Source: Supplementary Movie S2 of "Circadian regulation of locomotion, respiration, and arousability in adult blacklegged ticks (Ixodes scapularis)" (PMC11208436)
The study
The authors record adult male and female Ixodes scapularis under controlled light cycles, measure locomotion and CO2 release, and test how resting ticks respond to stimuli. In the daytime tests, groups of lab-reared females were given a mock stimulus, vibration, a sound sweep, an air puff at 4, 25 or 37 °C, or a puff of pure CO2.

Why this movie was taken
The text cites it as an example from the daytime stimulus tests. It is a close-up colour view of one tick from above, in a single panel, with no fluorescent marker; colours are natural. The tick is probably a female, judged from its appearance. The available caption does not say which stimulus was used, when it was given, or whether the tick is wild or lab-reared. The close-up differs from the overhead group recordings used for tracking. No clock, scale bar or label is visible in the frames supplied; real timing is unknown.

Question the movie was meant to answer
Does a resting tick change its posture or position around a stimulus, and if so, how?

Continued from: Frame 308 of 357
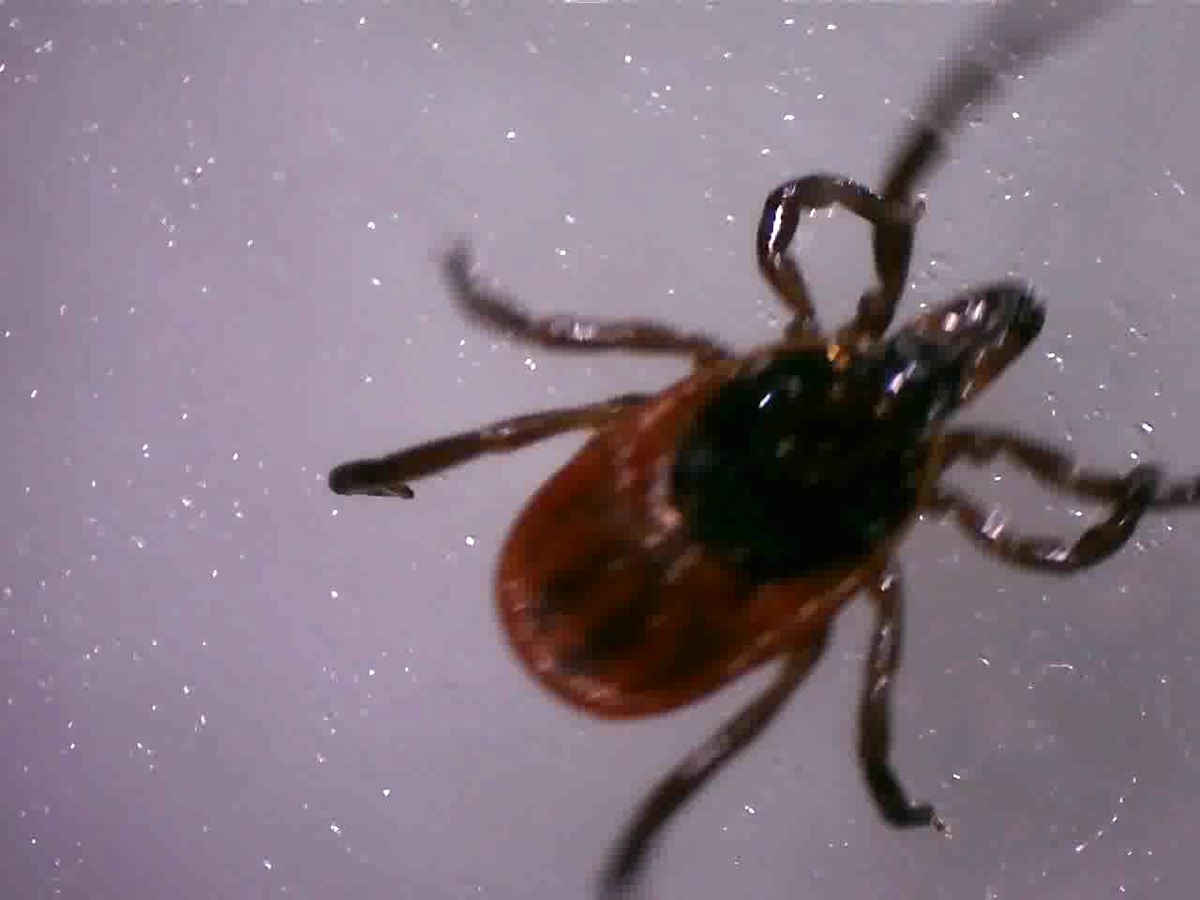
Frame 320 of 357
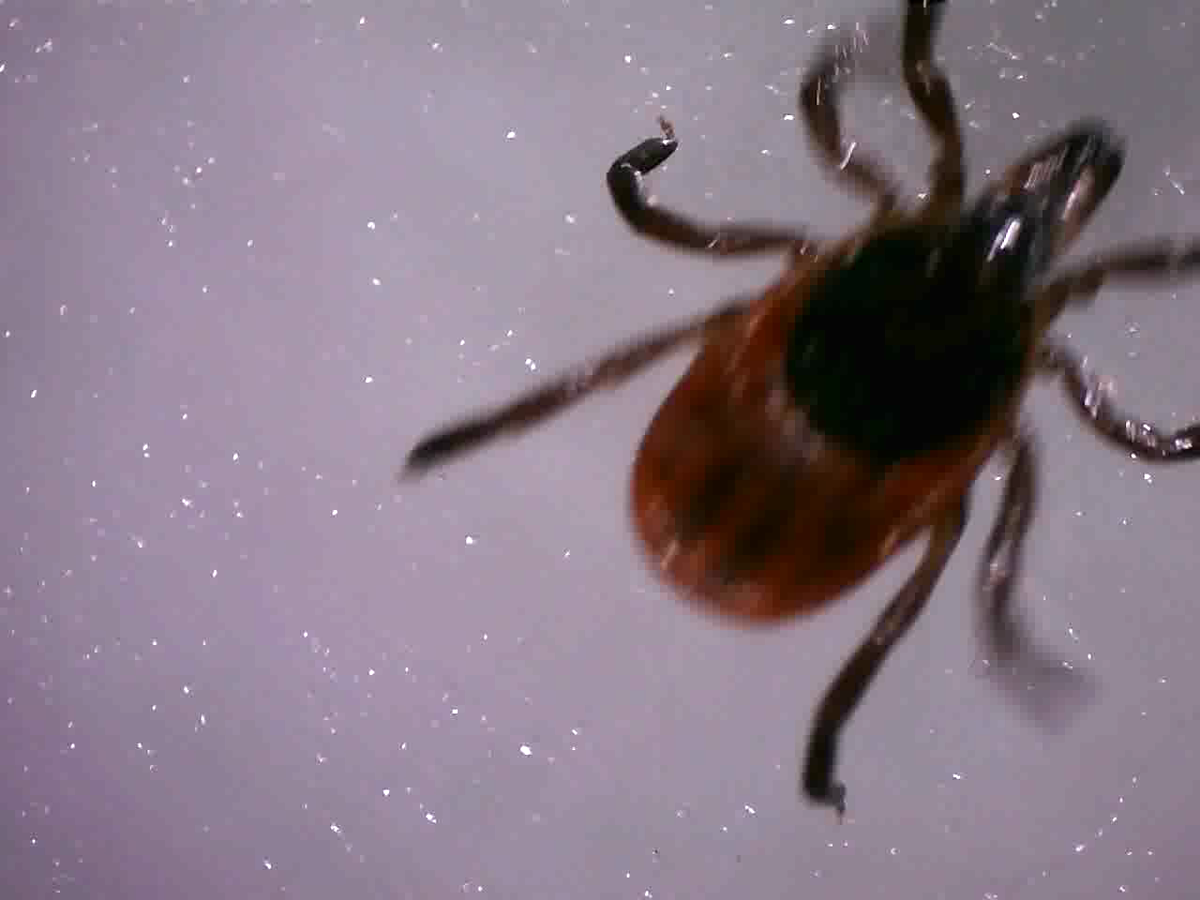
The tick carries her single surge into repeated forward steps, so a walking rhythm is now clearer. Her left third and right fourth feet swing forward together and slow to a hold almost together, both very probably landing. Only then does the right third foot come free and swing outward and forward, with the left second leg blurring as it begins to lift. This exchange between diagonal leg sets matches the alternating gait of many arachnids, probably set by synganglion circuits that keep neighbouring legs out of phase.

Her body drifts forward, slows as the new grips form, then moves fastest as the next legs lift. The left fourth leg straightens behind her, its tarsus drawn forward over claws that roughly hold their place, so it is probably extending to push until its own release.

She also veers slightly left, reversing the earlier turn. Her left foreleg had already swept that way, so sensing may guide the steering, though no cue is visible.

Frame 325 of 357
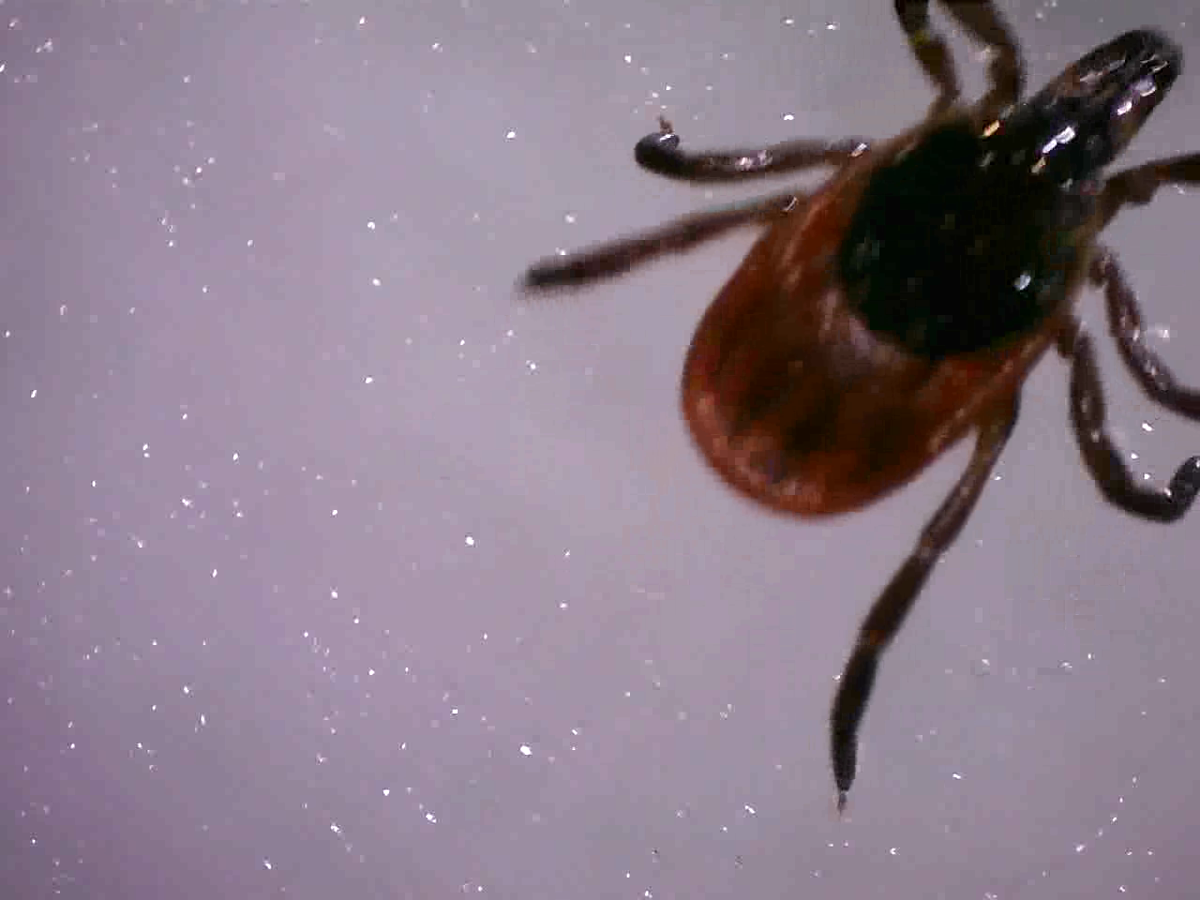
The tick walks on, and her legs now work as two alternating sets. The left third and right fourth feet keep their places while the left second, left fourth and right third legs are in swing, which strengthens the diagonal-gait reading. The left fourth foot, stretched behind her last time, has let go: it travels forward faster than the body, then slows, though no landing is visible. The right third swings forward and outward and loses its blur, so it may be setting down. The left second passes out of view.

Her heading stays steady, so the leftward turn has stopped, but her body still slides some 15-20° to the left of its own axis as it advances. The right fourth leg straightens over its planted claws and probably pushes from that side, which could add to the leftward drift, while the left third swings back around its hold. Her advance eases slightly as the swinging feet slow, much as before when new grips formed.

Her foreleg tips lie out of view, so whether she is still sampling cannot be judged.

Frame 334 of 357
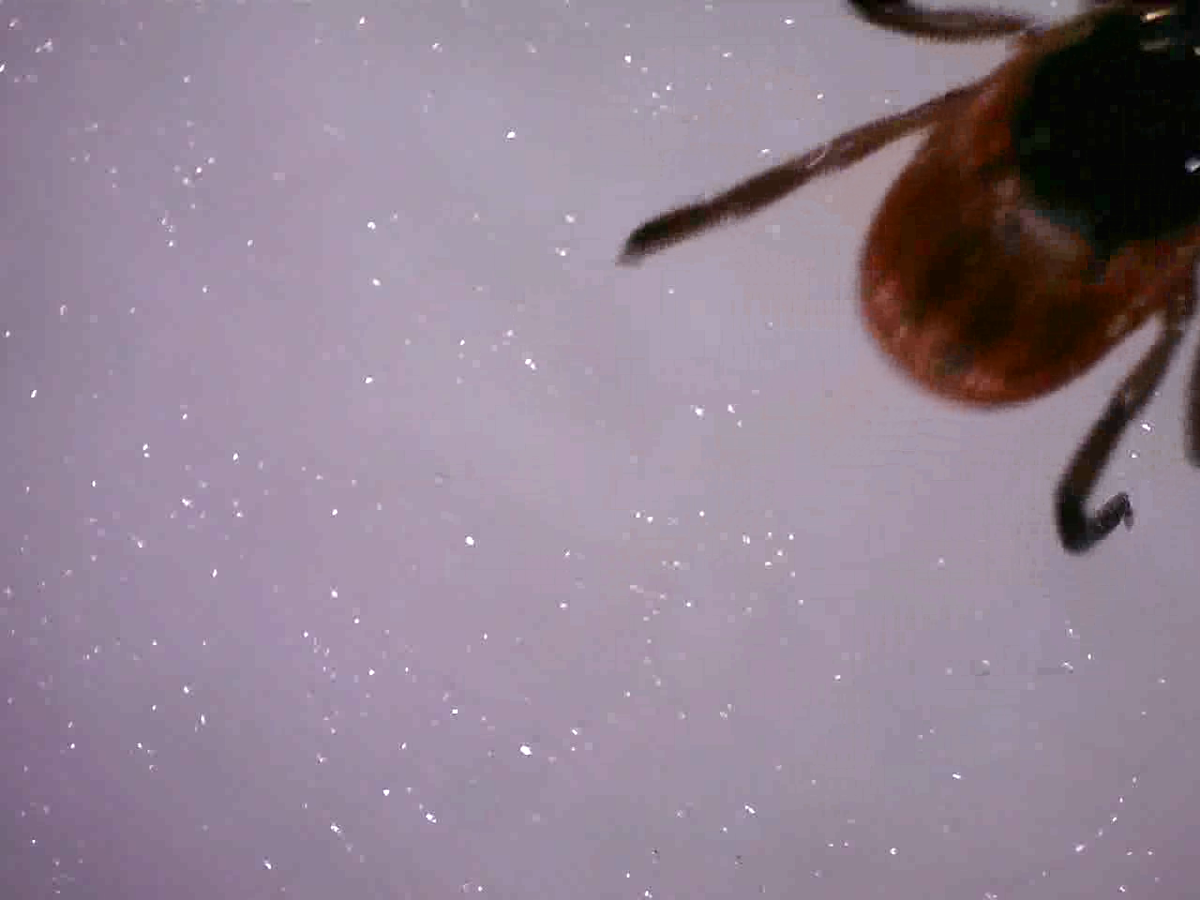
The tick keeps her walking rhythm, and the stance set now becomes the swing set. Her right second leg is already blurring early in the interval, the right fourth claws then let go, and the left third foot follows almost at once. Meanwhile the right third holds its place and so had very probably landed, while the left fourth roughly holds before its tarsus is drawn forward as the leg straightens.

Adding the right second to the left third and right fourth strengthens the diagonal-gait reading. These legs probably share a phase set by synganglion circuits, with load signals trimming each release.

Her body speeds up during the swings, then eases as the right fourth stops in a tight hook, probably landed, while the left third is still going forward. Extension of the left fourth probably supplies part of the push. Once the other set is in swing, her drift changes from the left of her axis to the right, so her body may sway as support passes from one set to the other. Her mouthparts and forelegs have left the view, so what guides this cannot be judged.

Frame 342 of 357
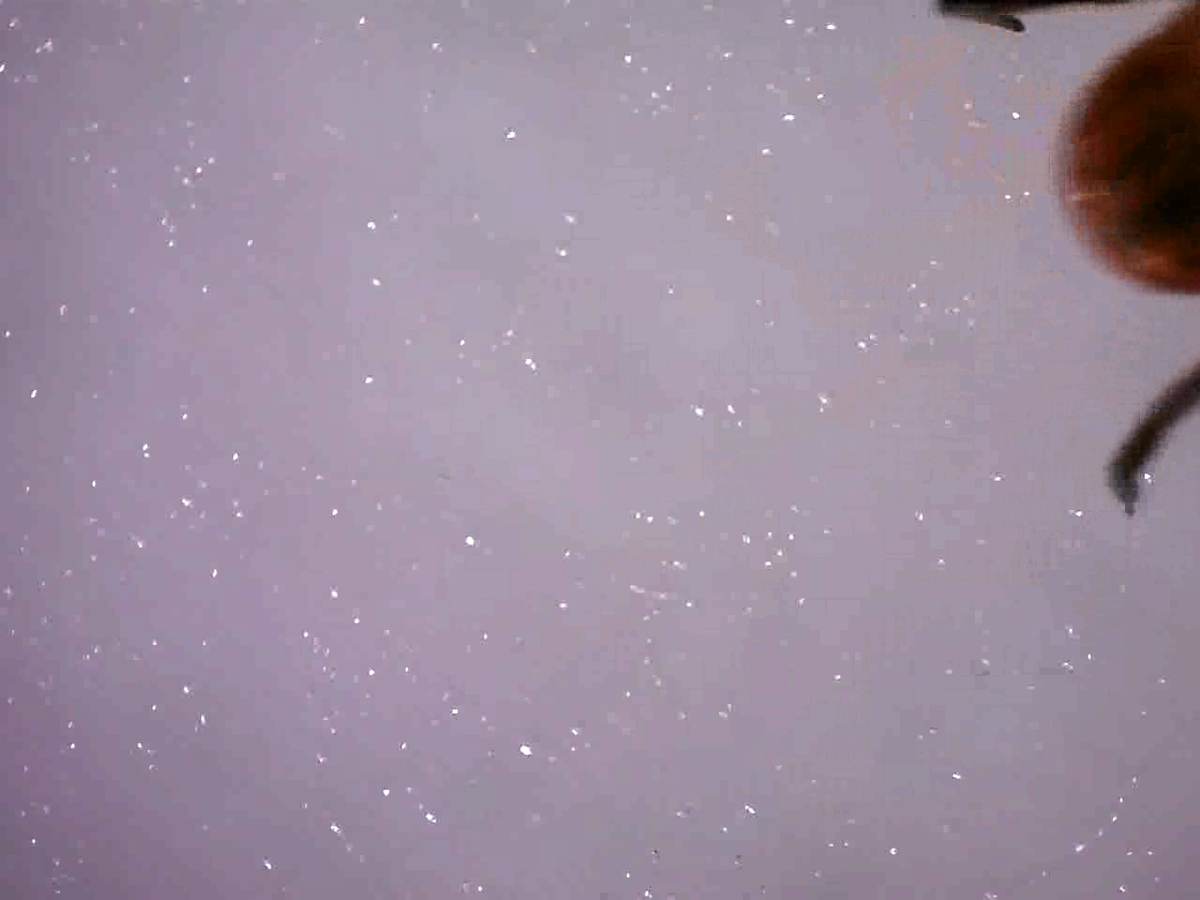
The tick keeps walking, and support passes between her two rear legs as the alternating gait predicts. The right fourth claws hold one place throughout, confirming that foot's landing. Soon after the interval begins, the left fourth foot lets go from its stretched position, swings forward in a fast blur, then slows. Its leg flexes into a hook and the tip holds briefly at the end, so it has probably landed. This is that leg's third forward swing since she left the pivot, so its rhythm is now repeated, although her front legs cannot be checked.

As her body moves away, the right fourth leg opens from its hook and its tarsus tips up over the claws. Haemolymph pressure and leg muscles are probably extending it to push, and the resulting stretch may help the synganglion time its next release.

She still drifts to the right of her axis without clear rotation. This is sustained displacement from her resting site, but no visible cue shows whether she is searching or fleeing.

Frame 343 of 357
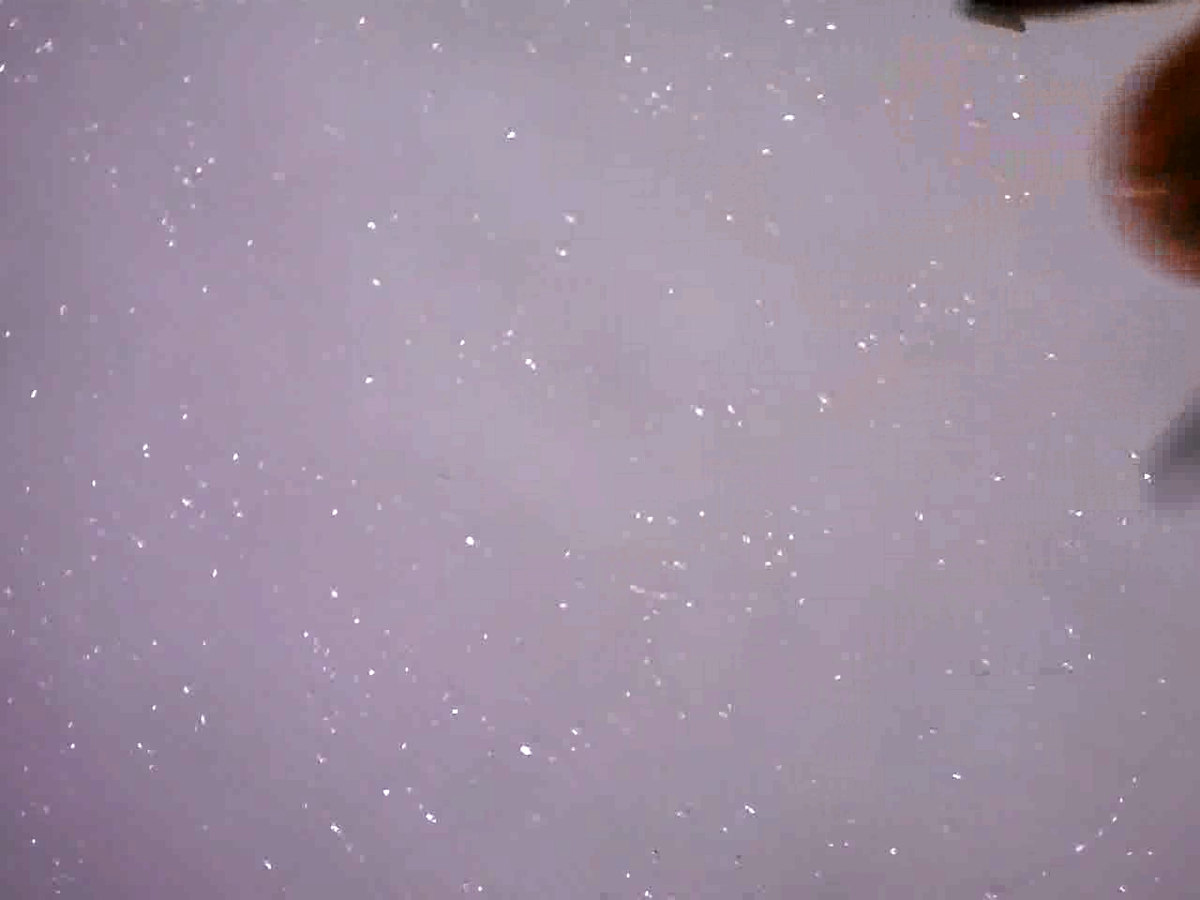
The tick releases her right fourth foot and starts its next swing, just after her left fourth foot has taken hold. In a single frame the stretched right leg goes from a sharp, anchored tarsus to a pale blur lying further forward, mostly out of view. This is too quick for a stance leg, though compression softens its outline, so the exact position of the foot is uncertain.

The left fourth tip has not moved while her abdomen slides forward past it. That supports its landing, judged only probable last time, and shows it taking over as the rear support.

This release at full extension, with the opposite foot already gripping, is what I suggested stretch and load signals to the synganglion would produce. A central rhythm alone could give the same timing, however, and one exchange cannot separate the two. She is still walking away, with no sign of settling back to rest.

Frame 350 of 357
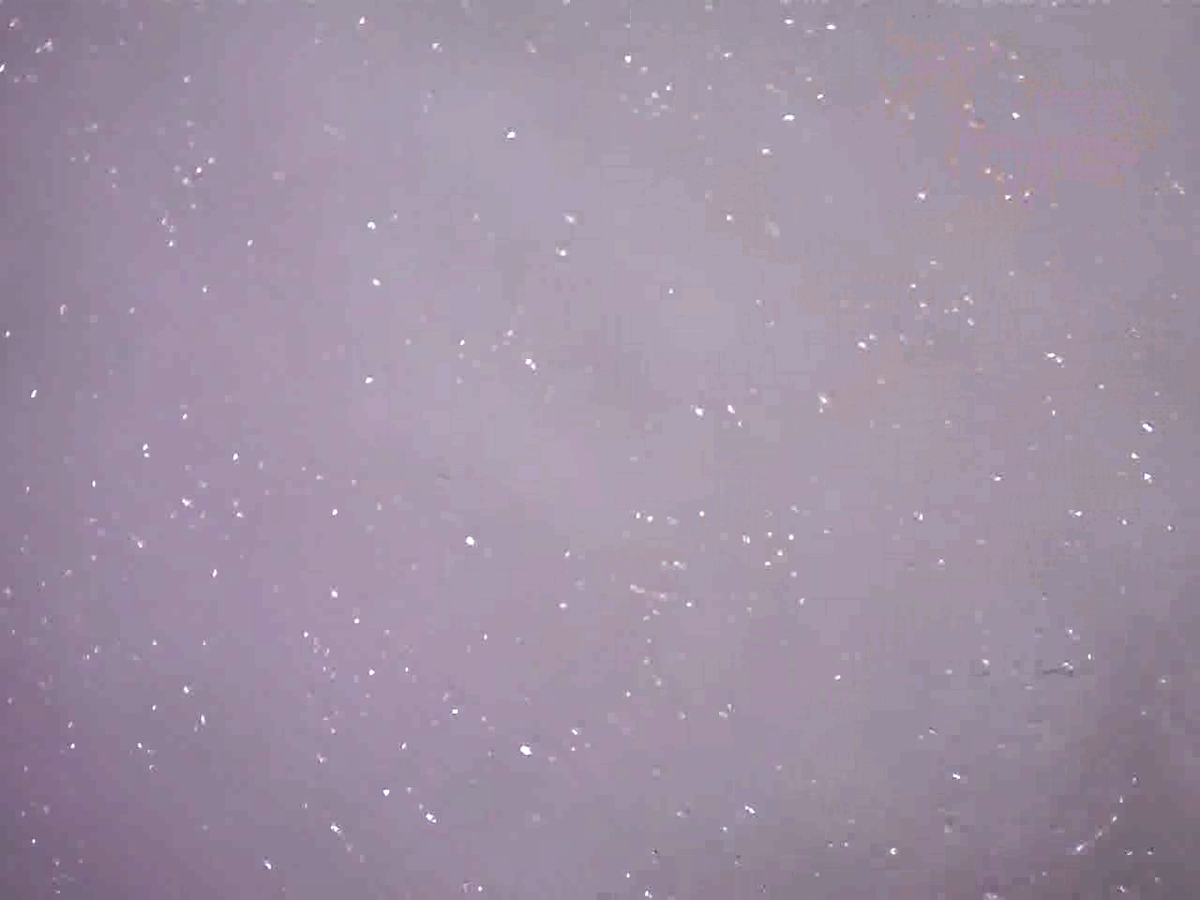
The tick walks out of view, and the last thing she shows is one more handover at the rear. Her left fourth foot holds its place as her abdomen slides away, confirming its grip. The leg is drawn out straighter behind her, then the tip suddenly leaves its hold, with only a trace visible for a moment before the substrate is empty. A foot that stays put and then vanishes that abruptly has very probably let go to swing, again at full stretch. The right fourth leg was lost from view earlier in its own swing, so whether it had landed first cannot be checked.

She has gone from folded rest, through foreleg scanning and turning, to sustained walking that abandons her resting site. Once roused, her synganglion evidently kept the walking circuits active rather than returning her to rest. Whether a breath-like cue triggered this, and whether she was seeking or escaping it, remains unproven.

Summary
An unfed tick saves energy and water by resting, and senses hosts mainly through the Haller's organs on her forelegs; the synganglion, her fused brain, links these signals to leg movement. Real timing is unknown, so times are frame numbers. She rests with folded forelegs from frame 1 and holds still through a passing haze that starts near frame 46, is thickest near 62 and largely gone by 96, probably moisture fogging a surface. Between 96 and 140 her forelegs open, and by 184 they are raised and scanning. She then turns about 60° to her right on gripping feet. From about 176 to 271 her right second, third and fourth legs step backward in turn; her left third and second then swing forward (259–289). The pivot blends into a sidestep, and she first surges forward, and partly left, by 308. From 308 to 343 she swings back some 15° to her left and walks with her legs alternating in roughly diagonal sets, rear feet mostly gripping until stretched. By 350 she has left the view. Muscle flexion and haemolymph-assisted extension probably drive these movements.

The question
Partly. The tick clearly changes both posture and position: folded rest (frames 1–96) gives way to spread, raised forelegs (140–184), then a rightward turn (176–271 and on), and finally walking that abandons her resting site (308–350). The movie does not prove that a stimulus caused this. The haze dims the bright points, lifts the darks, blurs her outline and clears from one side first, so it is fog rather than an exposure change, and the scene is nudged slightly as it arrives. A second resting tick, a male in the companion movie, passes through the same sequence: a similar haze and nudge, then forelegs opening about 85 frames after it begins, against about 70 here, then turning and walking. That makes a delivered puff, such as breath, the likely trigger; breath is used to start questing in other tick species (PMC6707551). The response was delayed and graded rather than a startle. With no stimulus label, clock or mock-treated tick in either movie, chance waking is less likely but not excluded, the effective part of the cue (CO2, heat, moisture, airflow or vibration) is unknown, and host-seeking cannot be told from escape.

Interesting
First, her sensory legs rouse before her walking legs (96–206), as they do in the male of the companion movie. The synganglion may release sampling at a lower threshold than locomotion. I am confident of the order in both ticks, unsure it is general. Graded, timestamped puffs with mock controls, in ticks with intact or covered Haller's organs, would test it.

Second, during the pivot her inner legs step backward front to back, while two outer legs step forward back to front (176–289). Back to front is the usual order for forward walking across arthropods (PMC8427173), so each side's stepping circuit may reverse independently. The directions are clear, but one turn gives limited support. Tracking feet through many left and right turns would show whether it recurs.

Third, in walking, the rear feet usually let go when stretched, the right fourth just after the left fourth grips (342–343). Load and stretch signals may time release, but a central rhythm alone could produce this; my confidence is low. Adding small weights, tilting the substrate or holding one foot briefly should shift release if feedback matters.

